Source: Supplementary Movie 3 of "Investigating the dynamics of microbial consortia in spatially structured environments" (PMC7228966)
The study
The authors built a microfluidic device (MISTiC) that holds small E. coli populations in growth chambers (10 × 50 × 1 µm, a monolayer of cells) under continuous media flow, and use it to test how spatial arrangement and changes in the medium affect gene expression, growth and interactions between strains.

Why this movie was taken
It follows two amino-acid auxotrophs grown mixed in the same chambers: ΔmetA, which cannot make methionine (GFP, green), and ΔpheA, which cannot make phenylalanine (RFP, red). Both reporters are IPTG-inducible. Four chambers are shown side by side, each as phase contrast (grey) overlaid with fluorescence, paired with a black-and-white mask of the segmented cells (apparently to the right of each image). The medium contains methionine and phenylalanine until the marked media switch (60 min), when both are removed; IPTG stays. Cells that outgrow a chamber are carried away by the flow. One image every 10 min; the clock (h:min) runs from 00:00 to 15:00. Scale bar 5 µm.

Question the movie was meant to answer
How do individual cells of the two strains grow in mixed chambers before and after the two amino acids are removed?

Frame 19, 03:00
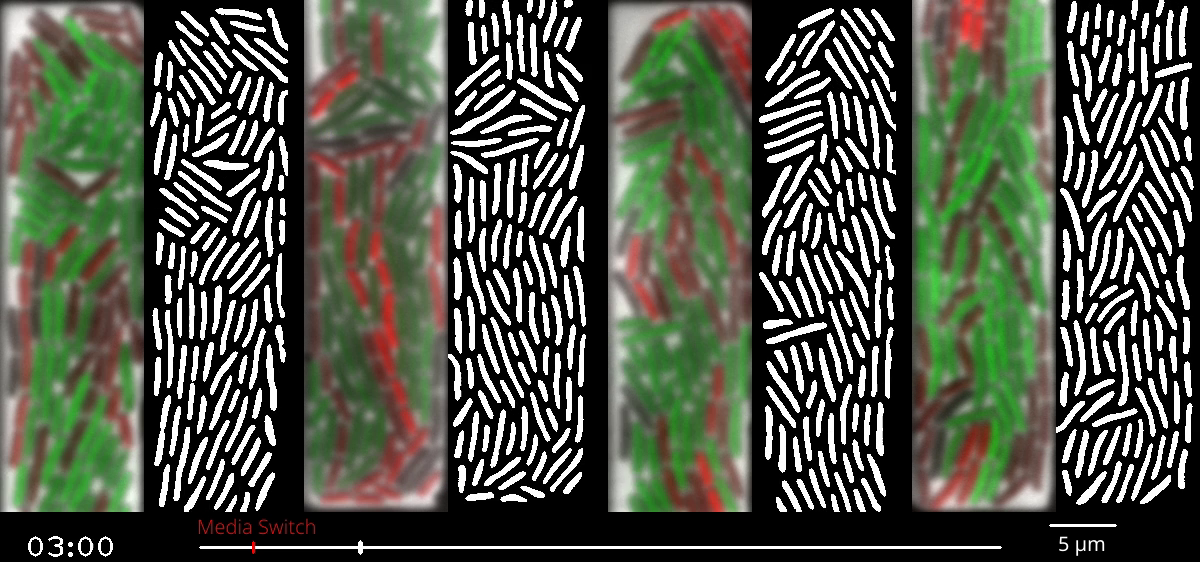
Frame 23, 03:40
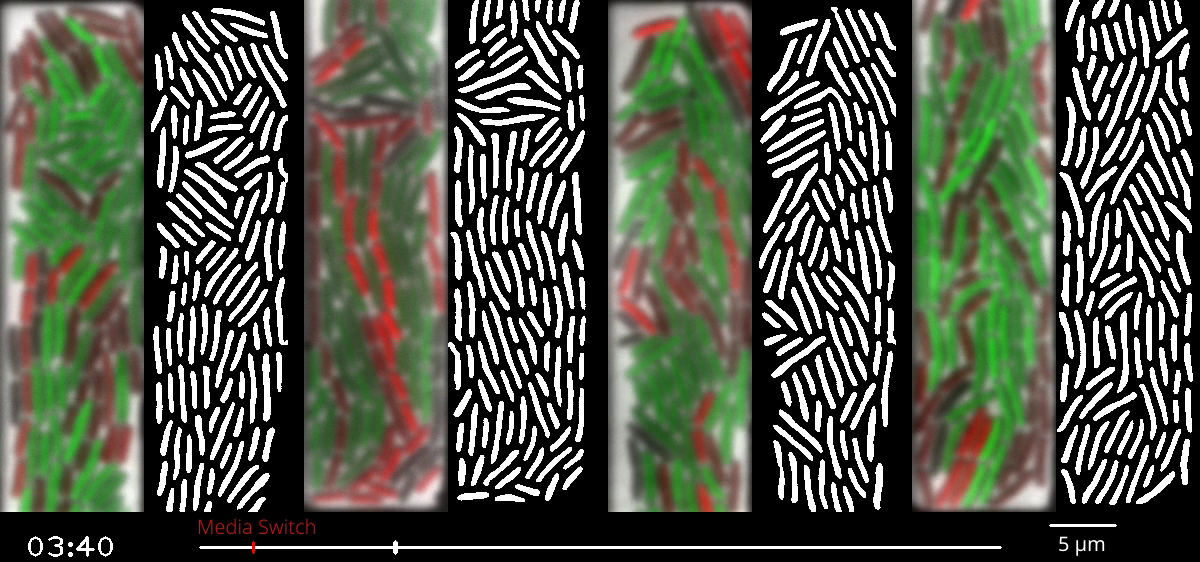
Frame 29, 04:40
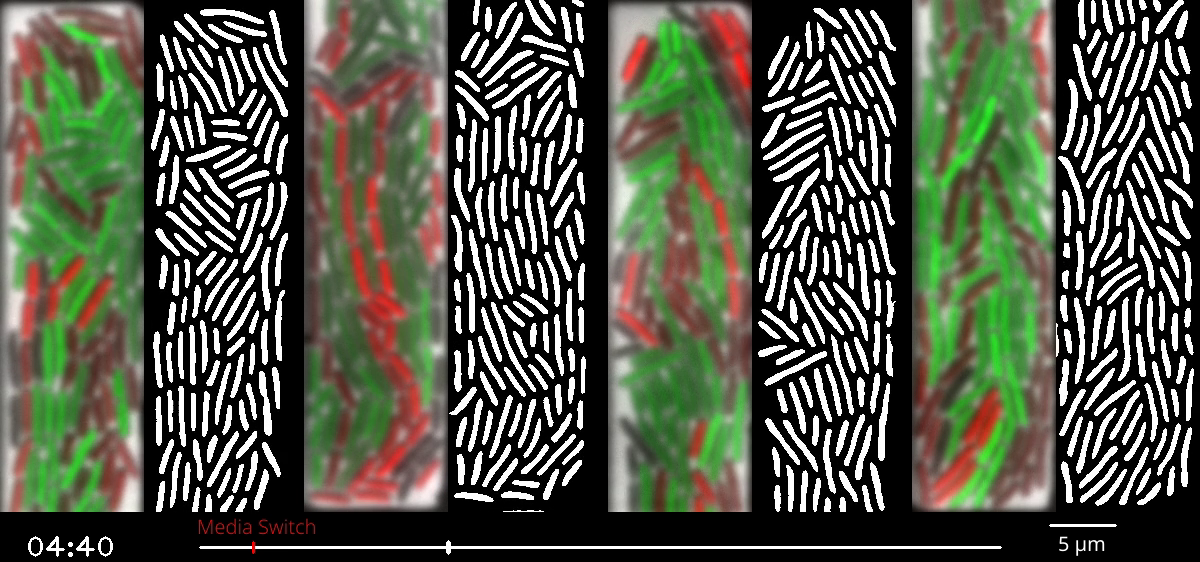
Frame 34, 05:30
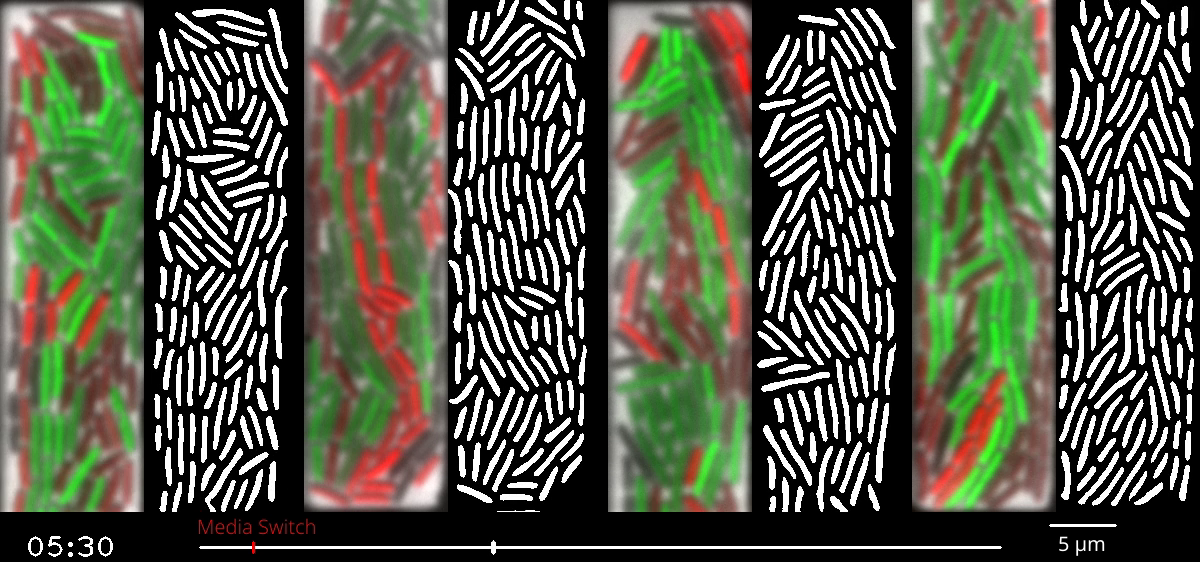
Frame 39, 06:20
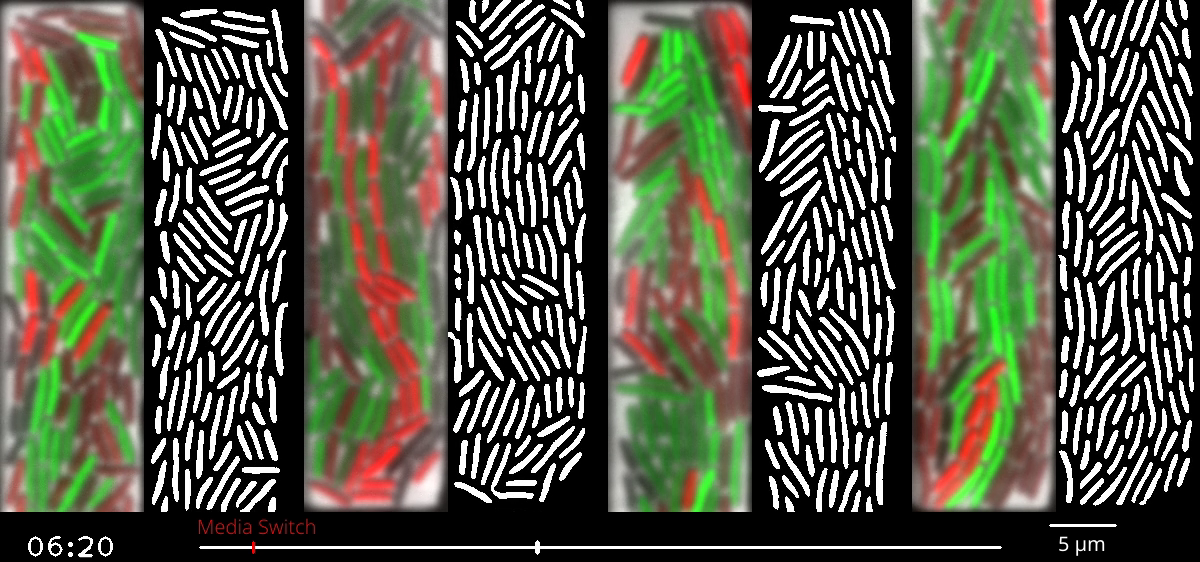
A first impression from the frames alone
ΔpheA may feed itself through prephenate that converts without PheA. Frames/notes: ΔpheA elongation did not rise detectably with the local share of ΔmetA, and dense, nearly pure ΔpheA families at closed ends kept enlarging. Established knowledge: TyrA also has chorismate mutase activity and makes prephenate; prephenate converts non-enzymatically to phenylpyruvate, faster in acid, and aminotransferases turn that into phenylalanine. ΔmetA has no comparable simple chemical bypass. Inference: accumulated or secreted prephenate could supply a slow trickle, perhaps helped by local acidification in packed chambers. This would look like cross-feeding in a mixed chamber but need no partner.

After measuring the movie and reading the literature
Phenylalanine-requiring cells keep growing, even among themselves
In four chambers, E. coli cells that cannot make phenylalanine kept lengthening for hours after it was removed, even with only their own kind within about 3 µm; the paper's partner-free control grew less, so a chemical bypass is unlikely to be the main source, though the movie itself cannot tell what feeds them.

After methionine and phenylalanine are withdrawn, red ΔpheA cells go on lengthening for hours while green ΔmetA nearly stops. The first reader noticed that ΔpheA growth did not rise with nearby ΔmetA and that red families at closed ends kept enlarging. Both hold in this movie. Strain averages follow the authors' curve. In 4 of 4 chambers, ΔpheA cells with almost no ΔmetA within 3 µm kept growing: 51 of 528 overlapping windows at 220-360 min averaged 0.118 per hour, against 0.116 for all ΔpheA. The local slope over the main period was -0.012 (CI -0.052 to +0.023), and an injected dependence raised the correlation.

What feeds them is not seen. No partner-free ΔpheA movie exists here, and no metabolite or pH was measured in the chambers. A flat response over 3-5 µm, inside a chamber 10 µm wide, is what a well-mixed shared pool would also give, so it is not evidence for self-feeding. The authors' monoculture control separates the ideas better: read by eye, ΔpheA alone grows at about half the mixed rate at 200 min and under a third at 400 min (Fig 5d). Pure pockets grow at the mixed rate, roughly two to three times the monoculture rate. The paper's chamber-level correlation, distance effect and phenylalanine in ΔmetA supernatant point the same way. Partner feeding is therefore the likelier main source of late growth (0.75), but that rests on the paper.

Several measurements cut against it. Across the movie's four chambers ΔpheA rate does not rise consistently with ΔmetA share. Early windows show ΔpheA doing slightly better among ΔpheA (-0.059, CI -0.128 to -0.007, n = 238), and chamber 4's closed end grew faster early (0.184 vs 0.145). Separated ΔpheA still doubles in about 370 min at 250 µm from its partner, so partner-free growth is substantial early. On the other side, closed ends were slower in 4 of 6 comparisons and late pure pockets were nominally slower (0.022 vs 0.034).

What remains for prephenate is the residual growth of ΔpheA alone. The authors model a higher basal rate for ΔpheA and attribute it to consequences of the deletion. The bypass is chemically plausible but untested. The medium is MOPS-buffered and flowing, which makes acidification unlikely, and the residual fades towards zero, as draining stores would; both points are inference. 

Neither other movie contains auxotrophs. Related mutants opened differ: S. aureus grows poorly without phenylalanine, Acidovorax not at all. Growing ΔpheA and ΔpheA ΔtyrA alone, with tyrosine, would settle the residual. The observation is sound, its main content is already in the paper's Fig 5d, and the proposed mechanism is unsupported as the main source and untested as a minor one.

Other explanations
1. Prephenate self-feeding (the finding). For: ΔpheA alone keeps slow, fading growth (Fig 5d dashed); fitted basal rate higher for ΔpheA than ΔmetA (0.21 vs 0.073); early local slope favours ΔpheA neighbours and chamber 4's early closed end grows faster (0.184 vs 0.145); TyrA makes prephenate and tyrosine (0.2 mM in the medium) could favour its build-up (established knowledge). Against: it does not explain why ΔpheA alone grows less than mixed; 4 of 6 closed-end comparisons are slower; late pure pockets are nominally slower (0.022 vs 0.034); flowing MOPS medium makes acidification unlikely (inference). As main source 0.05; as a meaningful part of the residual 0.15. Untested directly. 
2. Residual from protein turnover, stored phenylalanine or pre-culture carry-over (0.04 mM). For: monoculture growth falls towards zero. Not measured. About 0.5 as main source of the residual. 
3. Elongation or swelling with little biomass gain; the paper says elongation dominates. Contributor, about 0.2. 
4. Tracking or colour artefact: 0.05, since means follow Fig 5d.

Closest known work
Nearest: PMC7228966 (source, opened): ΔpheA growth alone, and extra with partner, already plotted; no bypass mechanism in the passages read. Left as new: only a 3-5 µm neighbourhood null in four chambers, which is minor. PMC4183505 (opened): S. aureus prephenate dehydratase mutant, greatly reduced growth without phenylalanine (OD 83% below wild type at 24 h); different species, source of growth not examined. PMC7546022 (opened): Acidovorax ΔcmpAc did not grow without phenylalanine over 7 days; opposite direction. PMC9066302 (opened): Keio ΔpheA with ΔmetA, co-culture OD 0.56 vs mean monoculture 0.466; bulk density only. PMC13345470 (opened): no match for pheA or prephenate. Spontaneous prephenate-to-phenylpyruvate conversion is recalled textbook chemistry; my searches found no open paper testing it in E. coli ΔpheA.

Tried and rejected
Single-interval growth against local fraction: noisy; pooled over frames 19-65 it gave small positive correlations (0.011 to 0.046, rising with radius) that I attribute to growth and ΔmetA share both falling with time, while frames 19-29 and 30-41 alone gave small negative ones (to -0.079). Hence 80-min windows with chamber and time removed. Between-chamber correlation: only 4 chambers, no consistent trend. RFP brightness as a growth readout rejected: brighter ΔpheA grew slower (rho -0.2). Frames before about 13 move too much. Overlapping windows inflate n, hence block bootstrap.

